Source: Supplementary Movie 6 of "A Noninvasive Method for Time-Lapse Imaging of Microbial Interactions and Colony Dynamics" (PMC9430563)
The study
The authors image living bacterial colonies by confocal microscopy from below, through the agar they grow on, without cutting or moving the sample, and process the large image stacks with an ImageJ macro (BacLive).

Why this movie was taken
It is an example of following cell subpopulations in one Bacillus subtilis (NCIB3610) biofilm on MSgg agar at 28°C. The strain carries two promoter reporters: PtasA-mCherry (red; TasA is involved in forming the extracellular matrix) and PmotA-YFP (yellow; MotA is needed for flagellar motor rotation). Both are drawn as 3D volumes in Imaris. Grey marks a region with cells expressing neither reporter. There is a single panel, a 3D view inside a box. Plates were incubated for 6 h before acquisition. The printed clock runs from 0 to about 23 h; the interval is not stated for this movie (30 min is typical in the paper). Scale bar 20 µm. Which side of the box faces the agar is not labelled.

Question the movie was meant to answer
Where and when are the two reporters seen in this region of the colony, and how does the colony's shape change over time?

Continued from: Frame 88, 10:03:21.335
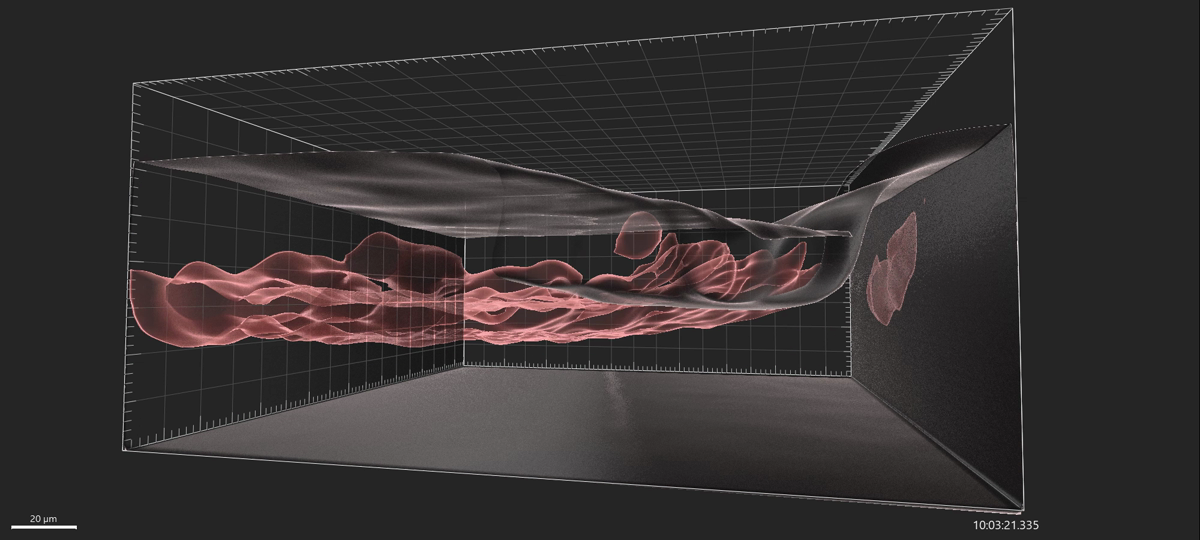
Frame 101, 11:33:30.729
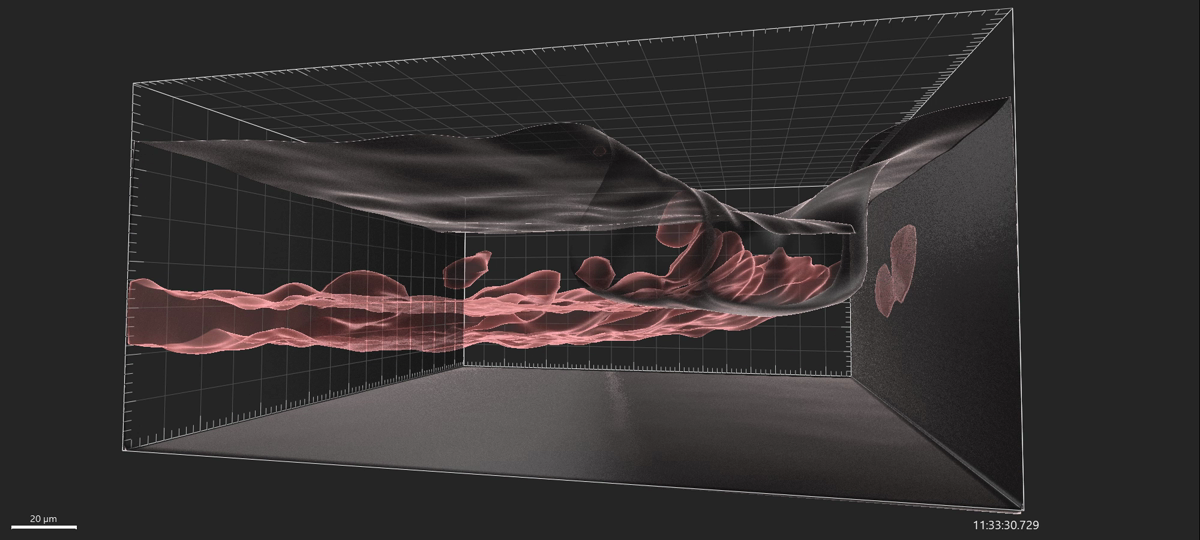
The colony boundary is deforming into a ridge beside a trough, while tasA-reporting cells remain strongest in a lower layer. In three steps, by about 10:31, 11:05 and 11:33, the boundary rises most next to the trough, its flank steepens and the low part recedes toward a narrow U. Such uneven rise favours folding over uniform thickening; in other B. subtilis colonies, deleting matrix genes, tasA included, reduces this structural complexity (PMC9486643), so a matrix-stiffened layer buckling under compression is plausible here.

At the outer end, the tasA layer loses its raised lobes mainly in the first step, then stays flatter with its underside nearly level. I earlier stressed downward settling, but this loss from above fits lowered expression with mCherry dilution, or deeper cells dimming, better. A detached lobe shifts and shrinks, so movement may contribute. High at the rising ridge, a separate tasA lobe appears at 11:05 and is down to a speck by 11:33, so its cells probably lie close to the rendering threshold. The tasA cluster beneath the trough flank persists, so loss is regional.

No motA signal returns, while the tall tasA body near its former site divides into two touching patches, apparently without motility reactivation.

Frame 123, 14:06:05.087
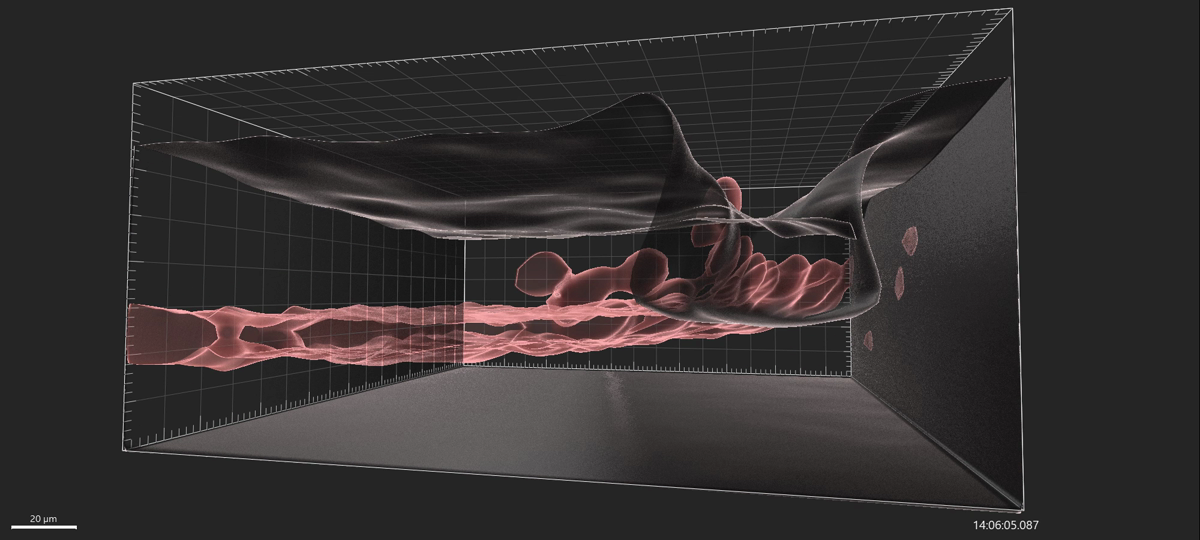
The colony boundary is folding more tightly: the ridge sharpens and leans toward the trough, most strongly between about 12:49 and 13:38, while the trough floor shifts away from it and their shared flank becomes nearly vertical. In other B. subtilis biofilms, growth compresses a matrix-stiffened sheet until it buckles, and that probably applies here. The last step lowers the ridge slightly, but the distant boundary and the tasA layer sink too, so this may be drift rather than relaxation.

tasA-reporting cells persist beneath the trough, and a lobe emerges high on its flank by 12:35, then enlarges. Another, elongated lobe shows faintly inside the ridge from 12:35 to about 13:24 and is gone by 13:31. Nearby lobes join into a bridge, whereas the outer layer loses its mounds and opens internal gaps by 14:06. Matrix expression thus appears to be declining outward but holding near the fold, although fold movement or depth-dependent dimming could produce part of this pattern.

One outer lobe joins the layer by 12:01 and separates by 12:35, so threshold crossing weakens my earlier suggestion that it moved. The patches at the former motA site shrink and break up, while a new small one appears closer to the floor by 13:31, leaving three by 14:06; no motA signal returns.

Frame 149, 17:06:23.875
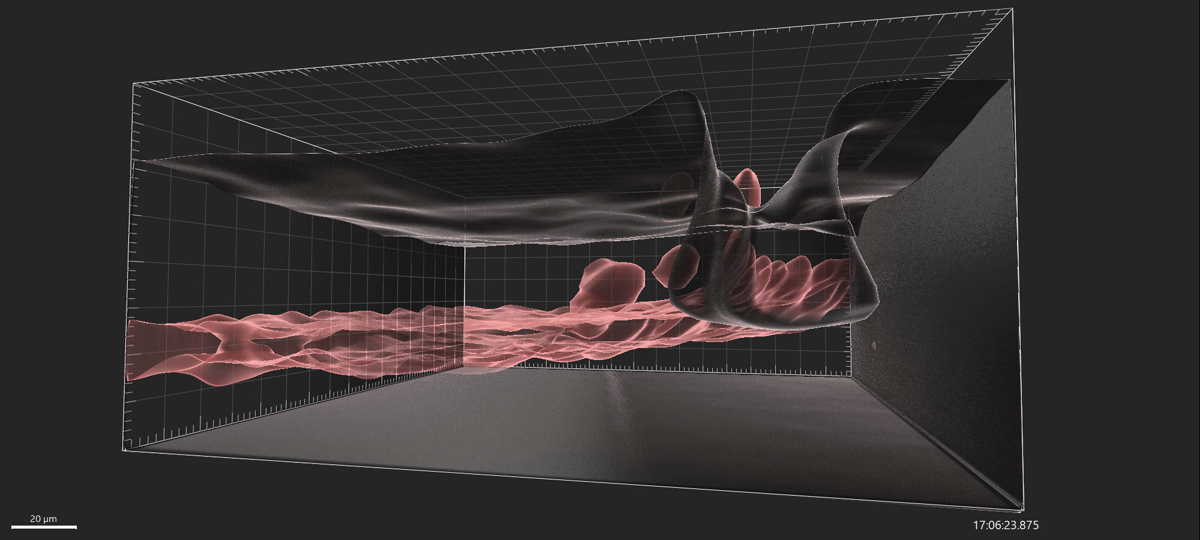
The colony boundary keeps folding around the trough, consistent with growth still compressing a matrix-stiffened layer. The ridge advances toward the trough, their shared flank steepens into a wall, and the opposite bank rises and steepens, narrowing the trough from both sides. The drop around 15:36 lowers boundary and tasA layer together, so that part is probably drift; the tightening is not.

The tasA-reporting cells hold on beneath the trough and in the outer layer, whose internal gaps partly fill in. That weakens my reading of a steady outward decline in matrix expression. Between layer and ridge, a detached lobe links to its neighbours around 15:08, then disappears by 16:03, and the bridge thins and parts by 17:06. mCherry dilution there, or stretching by the moving fold, could explain this. The lobe within the ridge, last seen around 13:20, is back by 15:01 and this time persists, so its cells were probably hovering near threshold rather than newly switching on tasA.

At the former motA site, the tasA remnants fade to almost nothing, without motA returning.

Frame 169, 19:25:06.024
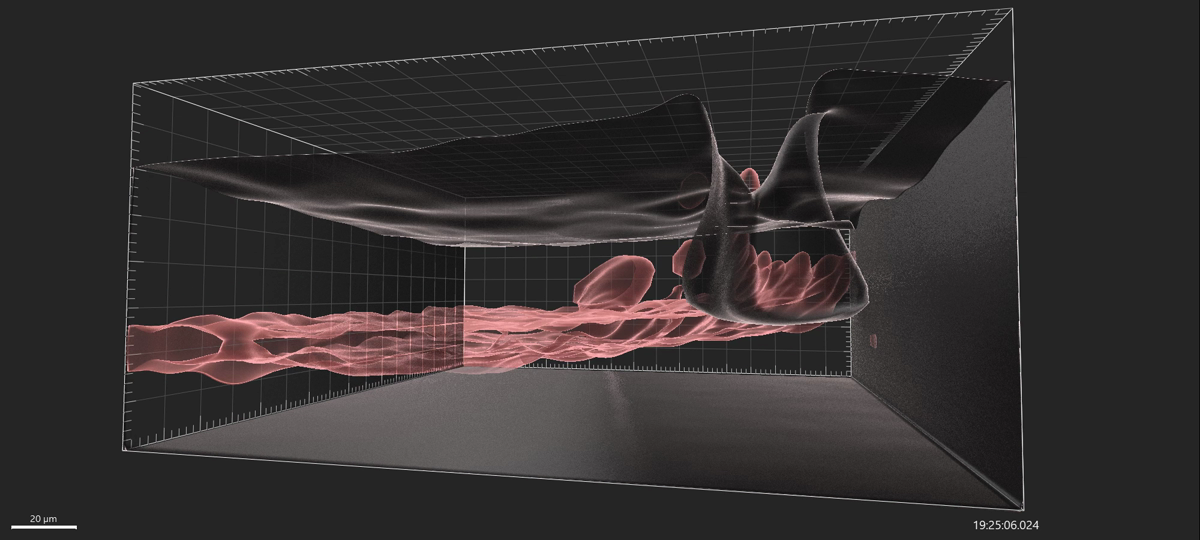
The colony boundary is still folding, but more slowly: the ridge barely gains height while the trough pinches inward from both sides. Its floor narrows with little change in depth, and the opposite bank leans in and steepens. This fits continued compression of a matrix-stiffened layer, with growth probably slowing as the colony ages, though growth itself is not measured here. A brief dip of boundary and tasA layer from about 18:01 mostly reverses by 18:36, so it was probably drift.

The tasA-reporting population is now mostly holding or dwindling. The outer layer persists but thins modestly at the edge of the imaged volume, and the lobes beneath and beyond the trough shrink, consistent with mCherry dilution or dimming under the thicker fold. The bridge between the two lobes beside the ridge returns at 17:34 and parts again by 18:01, so its earlier loss probably reflected near-threshold signal rather than stretching by the fold.

A tiny tasA patch near the former motA site comes and goes in size, also near threshold; motA stays undetected.

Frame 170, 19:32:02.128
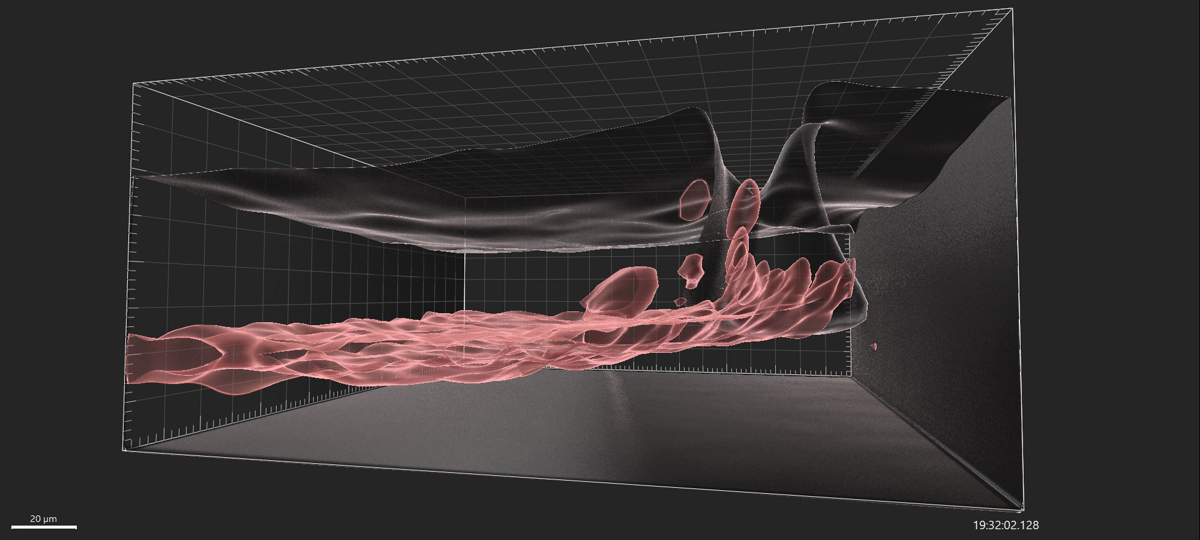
The tasA-reporting population probably changed little here. The clock advances seven minutes, but the view had been held since 19:04, so this is one acquisition step of about half an hour. What looks like a sudden gain is mostly existing matrix-expressing cells becoming visible, because the tasA volume is now drawn over the boundary and box walls that had veiled it. The outer layer keeps its outline and internal gaps, and the lobe within the ridge, faint before, is now distinct in nearly the same place.

The clearer view shows tasA-reporting cells rising from the layer beneath the trough as a stack of lobes, with a long one higher in the fold. Matrix expression therefore extends up along the fold, where it could help stiffen it, though some growth or threshold crossing cannot be excluded. The companion view, drawn without the boundary, shows these lobes before and after this step, but with a gap between two of them widening. The shrinkage beneath the trough in my last note was therefore partly concealment and partly real.

Ridge, outer boundary and tasA layer all sink by similar amounts, so this is probably drift. The lobe beside the trough becomes smaller and ragged, and the patch near the former motA site also shrinks, probably near threshold; motA stays undetected.

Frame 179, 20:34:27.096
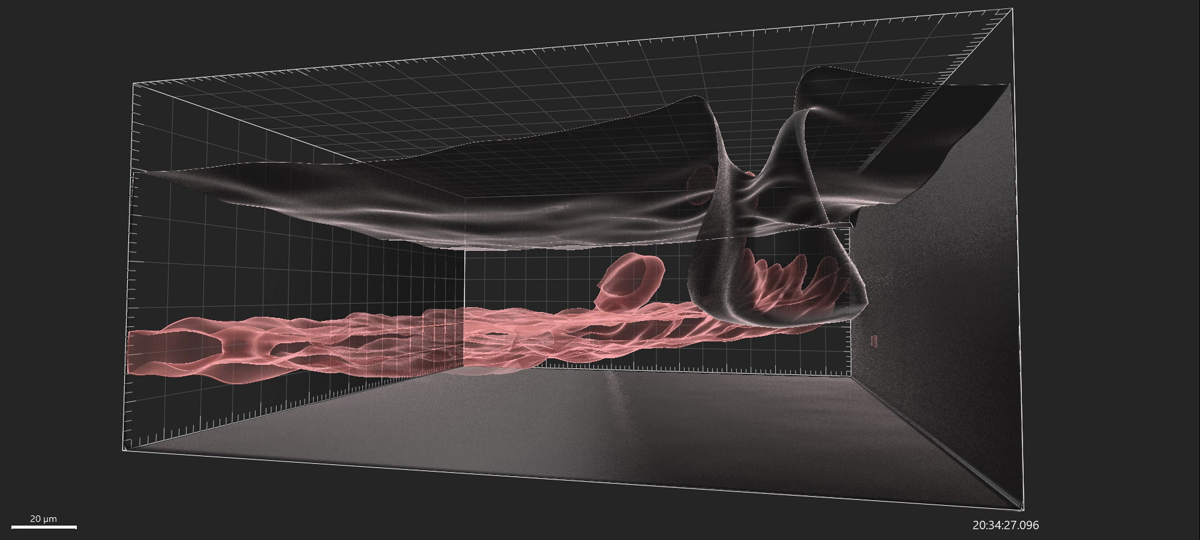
The colony boundary resumes its upward folding, while tasA-reporting cells mostly persist beneath it. In two steps, by about 20:06 and 20:34, the ridge and especially the opposite bank rise, and the bank leans farther toward the ridge, narrowing the trough's mouth while its floor barely moves. The outer boundary and tasA layer lift less, so drift may contribute but does not explain the difference. Continued compression of a matrix-stiffened layer probably does.

The boundary again veils the tasA volume, so the apparent loss around the fold is largely concealment: the lobe within the ridge remains as a faint outline and the long one shows only its tip. My last note placed these lobes along the fold too firmly, since some may lie behind its wall.

The outer tasA layer thins slightly, and the large detached lobe becomes rounder. The small lobe beside the trough, visible through the wall at 20:06, is gone by 20:34. It is missing from the unveiled companion view too, so its signal did fall below threshold, through mCherry dilution or simply by hovering near the limit. motA stays undetected.

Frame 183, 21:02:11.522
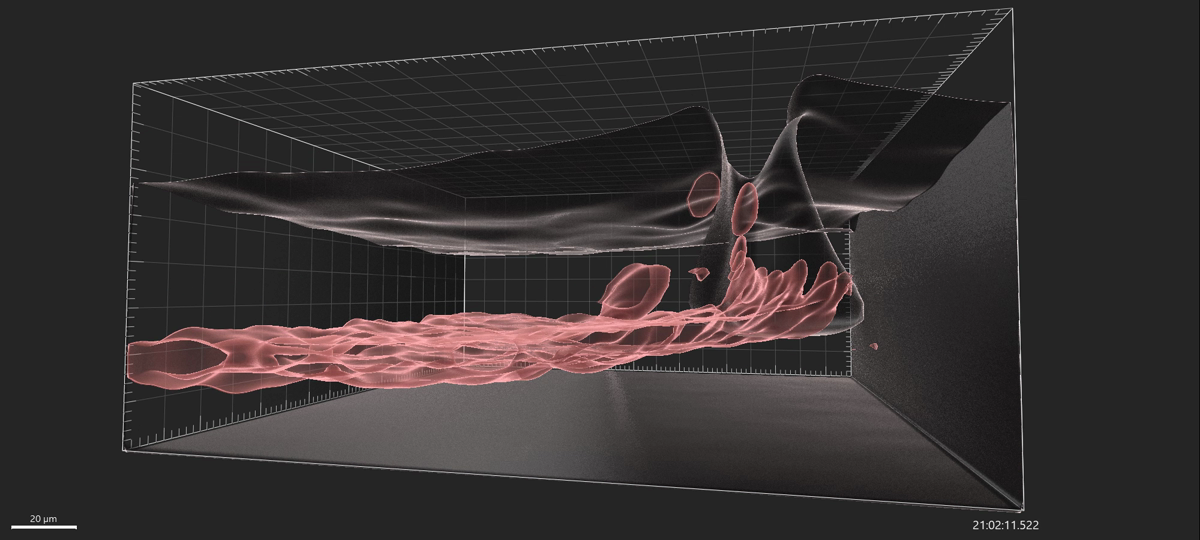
The tasA-reporting population mostly persists, with slow loss beneath the trough, and the colony's fold is being held rather than visibly rebuilt. Nothing moves until after about 20:48. Then ridge, outer boundary and tasA layer all sink by similar amounts, which is probably drift rather than relaxation of the fold, since the opposite bank still leans toward the ridge.

The tasA volume is again drawn over the boundary, so its apparent gain is mostly unveiling. The stack of lobes beneath the trough and the two separate lobes higher up reappear where they were at 19:32, so those matrix-expressing cells had stayed above threshold while hidden, although their depth relative to the fold wall remains uncertain. The stack's upper lobes are slimmer than at 19:32, and in the companion view the gap between lobes is wider, so matrix signal is probably eroding there. A small lobe beside the trough also returns after dropping out at 20:34, which marks it as near-threshold signal rather than steady dilution.

The large detached lobe leans over and flattens, perhaps through shifting signal or local movement. The patch near the former motA site shrinks to a speck, and motA stays undetected.

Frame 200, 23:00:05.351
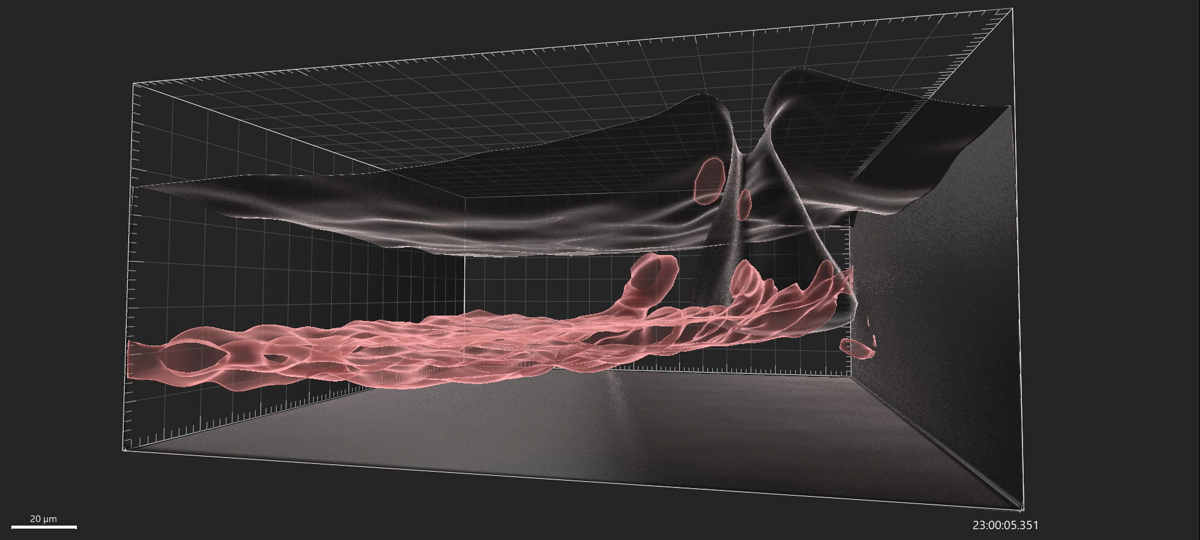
The colony's fold is nearly closing at its mouth, while tasA-reporting cells dwindle beneath the trough. After a brief dip around 22:18, probably drift, ridge and opposite bank rise and converge, roughly halving the gap by 23:00. The outer boundary and tasA layer end almost where they began, so drift cannot explain this. Local compression of a matrix-stiffened layer probably continues, and the fold was not simply being held, as I suggested at 21:02.

The tasA volume stays drawn over the boundary, so most losses here are not veiling. The small lobe beside the trough and the top of the stack shrink by 21:43 and are gone by 22:18; the long lobe then shortens stepwise. Falling mCherry or dimming under the thicker fold could explain this. The lobe within the ridge persists and rises with it, suggesting it is carried by the fold.

Elsewhere, the large lobe stands up on a stalk from the layer, and tasA patches enlarge near the former motA site. motA stays undetected, about 29 h after plating.

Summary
Genetically identical B. subtilis cells divide labour between motility and matrix production; in other work, SigD drives motility genes, while SinI relieves SinR repression of tasA. At 0:00, motA reporter fills the cut face, with only small tasA patches on its surface. The motA population retreats stepwise to one side by 4:30, splits into pockets by 8:05 and is undetected from 10:03. Dilution of stable YFP by growth, after transcription falls, probably explains this best. tasA signal first builds on the motA crest, but the authors' companion view of what appears to be the same run (Supplementary Movie 5) draws none there, so that early gain is uncertain. The firmer site is a swelling away from motA: in the companion view a tasA layer enters there at 3:35, as the swelling begins, and here it expands from 4:30 and spreads widely by 8:05. From 9:00 tasA lies mainly in a lower layer that persists to 23:00. Meanwhile the neither-reporter boundary rises, forms a ridge and trough by 11:33, and folds until the trough's mouth nearly closes at 23:00, probably through growth compressing a matrix-stiffened layer. Some smaller shifts are probably drift or changes in how the rendering veils tasA.

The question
The movie answers partly, in 46 steps about 30 minutes apart. Where and when the reporters exceed threshold is fairly clear: motA across the cut face at 0:00, confined to one side at 4:30, a remnant at 9:00, then gone; tasA sparse at first, extensive by 8:05–9:00, and a persistent layer with separate lobes at 19:25 and 23:00. Several small lobes come and go between acquisitions, so they sit near threshold. The shape change is also clear: a nearly flat boundary becomes raised, then deeply folded. Promoter activity is less certain, because stable proteins, rendering thresholds, depth-dependent dimming and a limited volume all affect what appears. The movie cannot show whether motA cells became tasA cells, or whether matrix causes folding; tasA and swelling become detectable within one acquisition of each other. Unlabelled agar orientation leaves "upper" and "lower" biologically ambiguous.

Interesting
First, much of the region vacated by motA gains no detectable tasA signal (4:30, 10:03); the tasA layer later spreads mostly above it rather than into it. Motility shut-off may therefore leave cells in neither programme, a state also seen in single-cell studies (PMC6282208), rather than switching them directly to matrix. I am moderately sure of the pattern, but not of the cell fates. Single-cell tracking with unstable reporters and a constitutive third label would test this.

Second, tasA signal persists at intermediate depth, away from both boundary and floor (9:00–23:00). Oxygen or nutrient gradients might favour matrix expression there. Confidence is moderate in the layer and low in the cause; a constitutive reporter would correct for dimming, and oxygen sensors or thin sections would test the gradient.

Third, the trough forms, in this view, near the border between the former motA side and the tasA-rich side. A mechanical mismatch there could focus buckling; in other B. subtilis biofilms, wrinkling has been linked to localized cell death and depends on the matrix (PMC13343845). Confidence is low, given perspective. Death dyes, replicate colonies and tasA or eps mutants would test this.

